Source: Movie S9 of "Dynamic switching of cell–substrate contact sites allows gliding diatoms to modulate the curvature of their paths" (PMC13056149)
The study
The authors track single cells of Craspedostauros australis, a raphid pennate diatom with a rigid silica wall that glides on surfaces using adhesive strands secreted through slits (raphes). They combine tracking with electron microscopy, interference reflection microscopy and a mathematical model to ask what sets the shape of a cell's path.

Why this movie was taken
It shows part of one cell's trajectory as an example of path shape. Brightfield time-lapse, 4× objective, 1 frame per second; contrast was inverted and the images made binary, so the cell is white on black. There is no fluorescent marker. The magenta outline and line are the tracking overlay (Fiji TrackMate) on the cell and its path. The small white specks are not identified. Single panel, no printed clock or scale bar. Acquisition was 1.625 µm per pixel, but the scale of this file is not stated. The file has many repeated frames, so real elapsed time is uncertain. Conditions were uniform, with no imposed gradient; the coverslip coating is not stated for this movie.

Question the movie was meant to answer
What path does a single gliding cell follow, and how do its curvature, sense of turning and direction of travel behave over time?

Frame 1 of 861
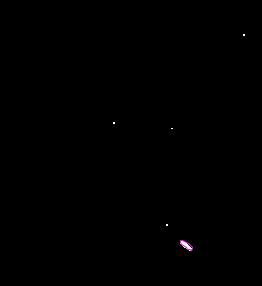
A single *Craspedostauros australis* cell rests or glides on a surface inside a silica wall too stiff to bend, so it cannot steer by changing shape. In raphid diatoms generally, each of the two valves carries a raphe, a slit split into two branches by a central nodule. The cell secretes adhesive mucilage strands through the slit, and these stick to the substratum. Actin bundles lie beneath the raphe, and in the prevailing model myosin pulls the strands along it, driving the cell the opposite way. Reversing the net force lets either pole lead.

The path should therefore depend on where strands grip, how the raphe is curved and which pole leads, though this movie resolves neither raphe nor strands. With no imposed gradient, persistent turning would point to the cell's own machinery rather than an external directional cue, although local differences in adhesion could still contribute.

At the start, the cell shows its elongated pennate outline, its long axis, the likely axis of travel, lying oblique in the field. No track trails it yet, so one frame cannot show whether it is moving, which pole leads or which way it will turn. The scattered specks are unidentified and far smaller than the cell; any that stay put can serve as landmarks.

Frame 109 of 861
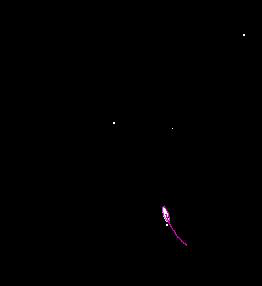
The diatom is gliding persistently with one pole leading, so its adhesion motors are probably generating a sustained net force in one direction along the raphe. It has travelled roughly two and a half body lengths without reversing. Progress is slow at first, then clearly faster per movie frame; more strands gripping and pulling together could explain this, but repeated frames prevent a firm claim about speed.

The path bends steadily clockwise as displayed, and the long axis rotates with it, staying close to the direction of travel. The rigid cell is therefore being turned as well as pulled forward, not slipping sideways. A curved raphe, or traction off the cell's midline, could supply that torque, though neither is visible here. The cell passes against or over one speck, which stays in place. Because the rotation began before this contact, the speck is unlikely to have started the turn. One arc cannot yet establish a fixed turning sense.

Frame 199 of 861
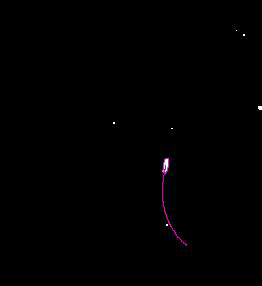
The diatom keeps the same pole leading and glides a little over three more body lengths without reversing, so the net pull along its raphe has probably held one direction. Its steering, however, does not hold: the long axis swings about 25 degrees further clockwise as displayed, from one side of the field's vertical to the other, but all of this comes in the first two-thirds or so of the stretch. Over the last body length the axis stays put and the path runs straight.

The turn has therefore faded without any loss of pace. While it lasted it was about 10 degrees per body length, looser than the 15 or so of the first stretch. Turning is thus not fixed by distance travelled, as it would be if the cell simply followed one unchanging raphe curve. Probably the grip that supplied the torque, meaning which strands or how much of the raphe touch the glass, has shifted while total pull stayed the same.

The cell was well clear of the speck while still curving, so that contact did not sustain the turn. A larger object, possibly another cell, appears at the field edge, too far away for contact. Without a reversal, the movie cannot yet show whether turning sense depends on which pole leads.

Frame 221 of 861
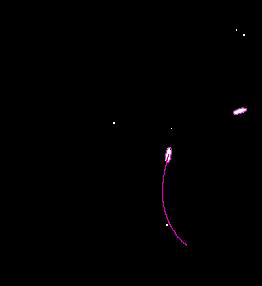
The tracked diatom keeps the same pole forward and glides nearly straight, advancing about 0.7 body length without reversing, at a pace close to the previous stretch. Its clockwise turn has not resumed: the axis shifts by only 2 to 3 degrees, if anything the other way, so traction along the raphe is probably well balanced across the midline while drive continues.

The object at the field edge now proves to be a second motile cell: it enters lengthwise, with a similar elongated outline, and covers nearly twice the distance over the same frames. This cell is probably also *C. australis*. It first travels almost straight across, then its axis and course bend counterclockwise as displayed, opposite to the tracked cell's earlier arc.

One cell running straight while the other turns on the same surface, beside specks that stay put, argues against drift or a shared flow bending both paths. Each cell's steering more likely depends on its own state, perhaps which pole leads or how its raphe meets the glass. The newcomer's arc is still short, and the cells remain several body lengths apart, so physical contact explains neither path.

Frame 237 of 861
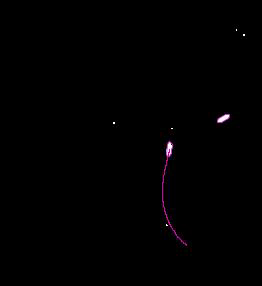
The tracked diatom still glides with the same pole forward but has slowed, advancing only about 0.4 body length, so the net pull along its raphe has probably weakened. The neighbour keeps roughly its earlier pace, covering more than a body length in the same frames, so repeated frames alone cannot explain the slowdown. Fewer engaged strands, strands pulling in opposition, or stickier attachment could each reduce the net drive.

The tracked cell's axis barely changes, continuing the straight run that began well before it slowed. The turn was therefore lost while the cell still moved at full pace, and drive has fallen only afterwards. The two changes probably have different causes, or different stages of one loosening grip.

The neighbour continues its counterclockwise turn, its axis swinging roughly 10 degrees while staying near its direction of travel. That strengthens the case for sustained off-axis traction in this cell. The two are closing but remain about four body lengths apart, so contact has not slowed the tracked cell.

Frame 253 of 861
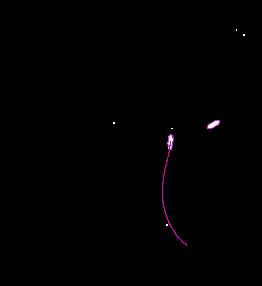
The tracked diatom keeps the same pole leading and regains drive late in this interval. It creeps forward less than a fifth of a body length at first, then covers more ground in the last few frames, about half a body length in all. The neighbour outpaces it at first but slows, and by the end covers no more distance than the tracked cell. Both share the same timebase, so this shift in relative pace cannot come from repeated frames. Each cell probably modulates its own net raphe traction, for example by changing how many strands are gripping and pulling, without reversing.

Neither axis rotates clearly. The tracked cell has now gone more than two body lengths since its first arc ended, enough for over 20 degrees at the arc's rate, yet its axis has crept only about 5 degrees, and in the opposite, counterclockwise sense. Slowing and recovering have left the heading alone, so changes in drive do not by themselves steer the cell. The speck ahead is still untouched and the cells remain about three body lengths apart, so contact explains neither change.

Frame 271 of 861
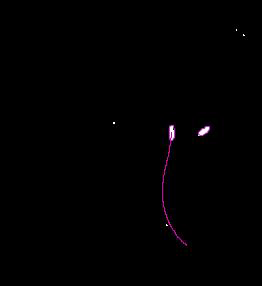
The tracked diatom has recovered roughly its earlier cruising pace, advancing about 0.6 body length with the same pole leading, so the slowdown was a transient loss of net raphe traction. Its clockwise turn has not returned with it. Instead the axis tilts about 5 degrees counterclockwise, bringing it almost along the field's vertical. This is the first change in turning sense strong enough to see within a few frames, and probably means that the set of gripping strands, or the stretch of raphe touching the glass, has changed.

Most of that tilt comes as the leading pole reaches and overlaps the speck ahead, without stopping. The first arc had ended several body lengths earlier, so contact cannot explain the straightening, but it could have helped to start this opposite tilt.

The neighbour moves somewhat farther and continues its counterclockwise turn by several degrees. About two body lengths separate the cells' centres, so they are still not touching.

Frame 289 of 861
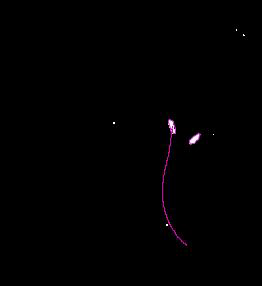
The tracked diatom nearly stalls and pivots, so its adhesive strands are now probably producing more torque than net forward pull. It advances only about 0.4 body length, mostly early, with the same pole ahead. Partway through, its axis swings roughly 15 degrees counterclockwise, against its original sense of turning, then holds there while the cell barely moves. Because the wall is rigid and the tilt persists, this is a real rotation of the whole cell and not a bend.

Axis and path now diverge clearly for the first time, so a cell keeping one pole forward can still reverse its sense of rotation, and can rotate with little travel. A few strands holding one part of the cell while others pull off-axis would do this. The speck it overran now lies hidden under or against it and could be acting as a pivot.

The neighbour keeps gliding and turning counterclockwise, covering about 0.8 body length, so the stall belongs to the tracked cell. They are still not touching.

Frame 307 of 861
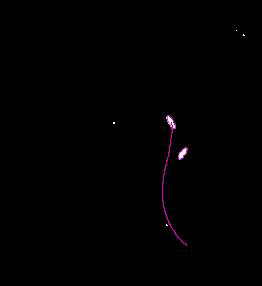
The tracked diatom still has weak net drive but keeps steering: it creeps about 0.3 body length with the same pole ahead while its axis swings roughly another 10 degrees counterclockwise. The turn against its original sense is therefore continuing, now alongside slow travel. The axis points farther counterclockwise than the direction of motion. The leading pole advances nearly along the cell's own axis while the trailing pole slides sideways toward the outside of the turn, so the cell pivots about a point in its front half. Firm grip near the front with weaker lateral hold behind would produce this, though the strands are not visible. Persistent torque without a pole reversal further separates turning sense from which pole leads.

The overrun speck has not reappeared behind the cell, so a pivot or drag remains possible.

The neighbour covers about 1.2 body lengths and turns roughly 10 degrees further in its usual sense. It passed without touching and the cells' centres are now separating, so direct contact did not cause the tracked cell's stall or pivot.

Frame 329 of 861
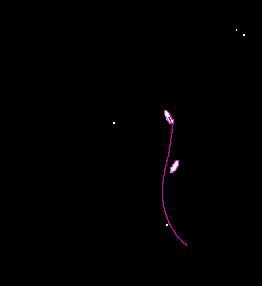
The tracked diatom's yaw pauses and it glides slowly along its new heading. It advances about 0.4 body length with the same pole ahead, and its axis rotates by only 2 to 3 degrees. In the previous interval the trailing pole slid sideways, whereas both poles now shift together, roughly along the long axis, and the course bends toward that axis. The off-axis torque has probably subsided for now while a weak net raphe pull continues. Whether the new turning sense will last is still open.

The overrun speck is still not visible, although the trailing pole has now cleared the place where it lay by about a quarter of a body length. It has probably been moved by the cell or is still held beneath it; the drawn path crosses the old site, so a faint speck left there cannot be wholly excluded.

The neighbour glides about one body length and its course turns roughly 10 degrees further counterclockwise, much as before. It is still faster than the tracked cell on the same timebase, and the two keep separating.

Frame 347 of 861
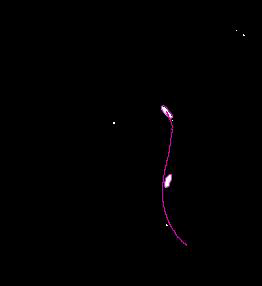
The tracked diatom yaws again as it creeps forward, so off-axis torque has returned alongside a weak net raphe pull. It advances about a third of a body length with the same pole ahead while its axis swings roughly 10 degrees farther counterclockwise. The leading pole again moves nearly along the axis while the trailing pole slides toward the outside of the turn, so the cell is still pivoting about its front half. The counterclockwise turn has paused and resumed, and is not a single brief pivot.

A small speck emerges beside the trailing pole late in the interval. It lies about half a body length farther along than the speck the cell overran, at a spot where none was visible before. If it is the same speck, the cell dragged or pushed it that far before letting it go, which would have added drag and perhaps torque. It could instead be another particle. Whether the cell now speeds up or straightens will test this.

The neighbour glides about one body length with slight net counterclockwise rotation. It comes alongside the tracked cell's old path, with no obvious deflection so far.

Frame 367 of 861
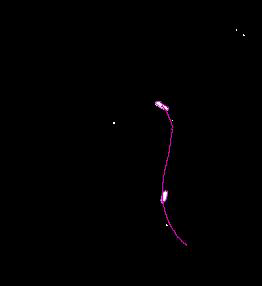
The tracked diatom regains some net raphe drive while its counterclockwise yaw continues. It advances roughly half a body length, more than in the previous interval, with the same pole ahead, and its axis swings gradually by nearly 20 degrees. The axis has now turned by more than 50 degrees since the pivot began, so that event opened a sustained turn opposite to the first arc.

The poles keep the motion they have shown since the pivot. The leading pole travels nearly along the axis while the trailing pole swings outward, so the turning point stays in the front half, as if strands there hold more firmly than those behind. In the first arc the cell turned about its middle, so the two arcs probably rest on different grips and not just opposite torque.

The emerged speck stays fixed as the cell clears it. The faster pace fits release from drag, but the speck is not needed to sustain the turn.

The neighbour glides about 1.1 body lengths onto the tracked cell's old path without obvious deflection, so any deposited mucilage has no visible steering effect yet.

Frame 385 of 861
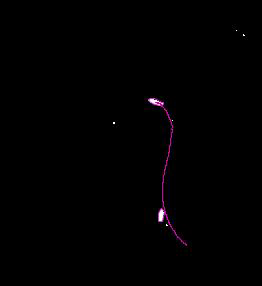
The tracked diatom is now in a sustained, tight turn opposite to its first arc, so off-axis traction is probably persisting alongside a modest net raphe pull. It glides about half a body length at roughly its recent pace, same pole ahead, and its axis swings some 10–15 degrees farther counterclockwise. That is at least twice the turning per distance of the first arc, so both the sense and tightness of turning have changed without a pole reversal.

The leading pole still travels nearly along the axis while the trailing pole swings outward, which supports firmer lateral hold near the front. The speck now lies more than a body length behind, so it cannot be the current pivot.

The neighbour glides about 1.2 body lengths, turning slightly counterclockwise, and crosses the tracked cell's old path to the other side. It neither follows that path nor visibly deflects, so any mucilage left there is not guiding it.

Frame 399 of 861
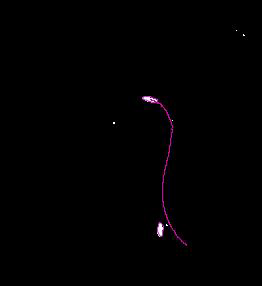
The tracked diatom keeps its modest net raphe pull, but the torque turning it has probably eased. It glides about 0.4 body length, much the same pace per frame as before, with the same pole ahead, while its axis rotates about 5 degrees counterclockwise. That is roughly half its recent turning per distance. Because drive holds while turning slackens, the two seem partly separable, as they would be if a change in where strands grip altered leverage without changing total pull.

The trailing pole still swings to the outside of the turn, but less than before, so the lateral hold near the front inferred earlier is weaker or better matched behind. The ragged thresholded outline limits any single-frame angle, though the change is steady across the interval.

The neighbour glides about 0.9 body length at its steady pace, still edging counterclockwise by a few degrees. It passes close beside a fixed speck without visible contact or deflection, so its gentle turn needs no obstacle.

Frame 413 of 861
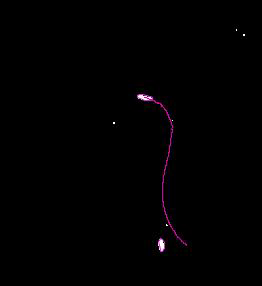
The tracked diatom keeps a weak, steady net raphe pull and goes on turning counterclockwise at the eased rate. It glides nearly 0.4 body length at about its last pace, same pole ahead, and its axis rotates another 5 degrees or so, visible only as a slow trend because the ragged outline tilts from frame to frame. Over this interval and the last, the earlier tight turn would have rotated it by more than 20 degrees, about twice what appears. The easing is therefore real but partial: torque has dropped to a lower level and not to zero. This still fits drive and steering varying separately. The axis keeps pointing a little farther into the turn than the path, so the front half probably still holds better than the rear.

The neighbour glides about one body length, roughly three times as far, and edges a few degrees counterclockwise by the end. It leaves the nearby speck behind, so its gentle turn continues without an obstacle.

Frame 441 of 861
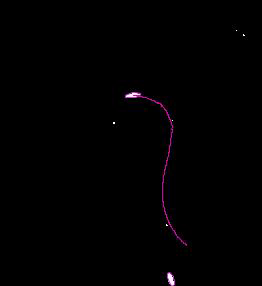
The tracked diatom keeps turning counterclockwise at about the same moderate rate while its net raphe pull stays modest and steady. It glides about 0.8 body length at nearly its previous pace per frame, same pole ahead, while its axis swings roughly 12 degrees, passing through the field's horizontal. That is about 15 degrees per body length: similar to the last two intervals, clearly below the tight turn before them and close to the start of the first arc, in the opposite sense. The turn has therefore settled to a lower curvature and did not stop and restart, so the grip that steers the cell has probably been stable here.

The leading pole travels close to the axis as the trailing pole swings outward, so firmer lateral hold near the front is again likely. No speck lies near enough to act as a pivot.

The neighbour glides more than two body lengths, turning roughly 15 degrees counterclockwise, and reaches the field edge. Both cells now turn the same way at very different speeds, so turning sense does not follow from pace.

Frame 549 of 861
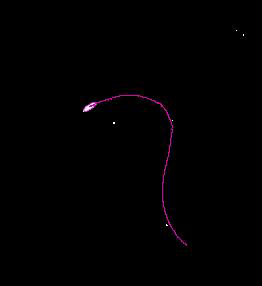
The tracked diatom keeps turning counterclockwise under a modest net raphe pull, and the turn relaxes further. With the same pole ahead, the cell glides about three body lengths while its axis swings roughly 30 degrees, so it turns about 10 degrees per body length. That is about two-thirds of the recent rate and within the range of the first arc, but in the opposite sense. Similar curvature of either sign, without a reversal, suggests that off-axis traction can act on either side while one pole leads, probably depending on which strands or stretch of raphe grip.

Pace is uneven, with somewhat more ground covered early than late, and never approaches a stall. The axis points several degrees farther into the turn than the path, so the cell still yaws as it advances; the first arc, at similar curvature, showed almost no such offset. The two arcs therefore probably differ in how the cell grips, not just in sign.

The nearest speck stays more than a body length away, and the neighbour has left the field early on. The continuing turn therefore needs neither obstacle nor neighbour, which supports steering by the cell's own traction, though uneven surface adhesion remains possible.

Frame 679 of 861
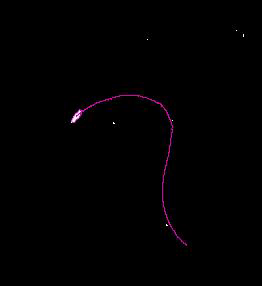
The tracked diatom is losing net raphe pull while keeping its counterclockwise turn, so fewer strands may be pulling together, or more may be opposing or holding fast. With the same pole ahead, it glides only about one body length, against three in the shorter previous interval. It decelerates to a creep, briefly picks up again, then stands still for about 40 frames. That halt is a real stall: specks elsewhere keep flickering from frame to frame while the cell's outline and position stay essentially unchanged, so the movie has not simply frozen. In slow-moving *C. australis*, two of the raphid myosins have been seen running in opposite directions in the two halves of a cell (PMC11420354), so a balance of opposing pulls is plausible here.

The axis swings roughly 18 degrees, all of it while the cell is advancing and none once it halts. Here the torque seems to act only with travel, unlike the earlier pivot, when the cell rotated while nearly stalled. Turning per distance nearly doubles, to about 17 degrees per body length, as the cell slows. In five other raphid species slow glides are likewise the more curved ones (PMC11962607). The axis still points farther into the turn than the path, and the nearest speck is still well clear of the cell. In the last frames the outline begins to shift very slightly backward, too little to call a reversal.

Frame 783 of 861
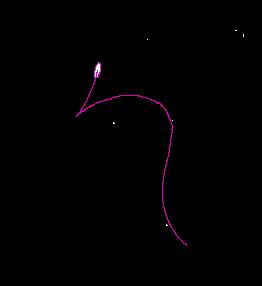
The diatom has reversed: net raphe pull now drives it toward its former trailing pole, straight out of the stall. The rigid cell does not turn around; its axis keeps its orientation as it backs out, leaving a sharp cusp in the path. It glides about three and a half body lengths, gathering pace, then slowing again. In the prevailing model, motors pulling the opposite way along the raphe would have gained the upper hand; in this species, raphid myosins reverse together with the cell (PMC11420354).

For the first half body length the cell backs out with hardly any rotation, then leaves its old track, so neither that track nor any mucilage on it acts as a rail. Retracing the arc would have required clockwise rotation; instead, the axis swings a further 23 degrees or so counterclockwise. Drive direction has flipped while rotation sense persists, so the turn now curves around the cell's opposite flank. It is also gentler, about 7 degrees per body length against 17 in the creep before the stall and 10 before that, and the axis lies within about 3 degrees of the path, where it had been offset by roughly 7. Probably a different stretch of raphe, or more of it, now grips, though contact is not visible. No object lies close enough to explain the switch.

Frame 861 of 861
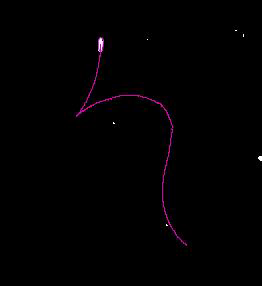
The diatom continues in its reversed direction, the former trailing pole leading, but its net raphe pull is now intermittent. It advances about 1.7 body lengths in surges separated by slow stretches, then makes no resolvable progress at the end. A new object, possibly another cell, appears at the far field edge during that final pause, so the pause is not entirely repeated frames, though it may be brief. Whether it precedes another reversal is unknown.

The axis rotates another 10–15 degrees counterclockwise, ending nearly along the field's vertical and close to its path. Turning per distance is similar to, or slightly below, that just after reversal, so uneven drive has not abolished steering.

Across the movie, turning sense switched while one pole led, then persisted when the leading pole changed. For this cell, therefore, travel direction alone does not set turning sense. Smooth arcs probably reflect lasting off-axis raphe traction, whereas the bend and the cusp mark changes in grip and in drive direction, respectively; the contacts themselves remain unseen.

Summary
*Craspedostauros australis* cannot bend its silica wall. In raphid diatoms generally, motors are thought to pull adhesive strands along the raphe, with net pull giving travel and off-axis grip giving torque; neither is resolved here. The cell first glided pole-first in a smooth clockwise arc (directions as displayed; frames 1 to about 173), ran nearly straight at full pace, then slowed and recovered (221–271) still nearly straight. Around frame 289 it slowed sharply over a speck and pivoted counterclockwise. That began a counterclockwise turn, tight to about 385 with one pause, then gentler. It slowed to a creep while turning more tightly, stalled at about 637–677, reversed without turning its body around, and kept rotating counterclockwise to 861. The stall is real, because specks keep flickering while the cell stands still. I give frames because elapsed time is uncertain.

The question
This movie answers the question clearly for the path and only partly for its cause. The cell follows smooth arcs joined by a kink and a sharp cusp. Curvature is variable: about 15 falling to 10 degrees per body length in the first arc (1–173), near zero for more than two body lengths (173–253), about 30 when tight (271–385), about 15 (385–441), 10 (441–549), 17 in the creep before the stall, and 5–7 after reversal. Turning is clockwise at first, straightens well before the kink, then is counterclockwise. One pole leads until the stall; the other leads after about 680, and rotation stays counterclockwise, so the turn then curves around the opposite flank. Travel direction alone therefore does not set turning sense. One cell with one reversal, and with raphe contact unseen, cannot give a general rule.

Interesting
1. The two arcs are not mirror images. In the clockwise arc the cell turned about its middle with axis and path aligned; in the counterclockwise turn before reversal the axis pointed about 7–14 degrees into the turn, outside one short pause, as if pivoting on its front half while the trailing pole slid outward. A companion track of the same species (Movie S3) shows the same front-half pivot in its spiral. Companion interference reflection movies (S6, S7) show cells switching between contact through both halves and through one, and in S7 the tight loops come with one half lifted. A switch from two-half to one-half contact near the kink would fit, but is a guess here. Contact imaging combined with pole tracking would test it.

2. The cell keeps its rotation sense through reversal and leaves its old track instead of retracing it, with gentler turning and little axis offset. Grip may move to another raphe stretch, or to more of it. The observation is firm, the mechanism a guess. Interference reflection imaging through many reversals, matched to each cell's raphe shape, would test it.

3. The clear switch in turning sense begins as the leading pole reaches a speck. A speck later emerges about half a body length farther along; if it is the same one, the cell dragged or pushed it. Speck drag could have triggered the pivot, although the first arc had already ended. The position is measured, but the speck's identity and causation are unsure. Beads placed in cells' paths, compared with clean surfaces, would test it.

4. Drive and steering vary partly separately: the first turn stops at full pace (around 173), and the tight turn halves at nearly steady pace (around 385). Higher-magnification tracking of both poles with strand or contact imaging would test what changes.

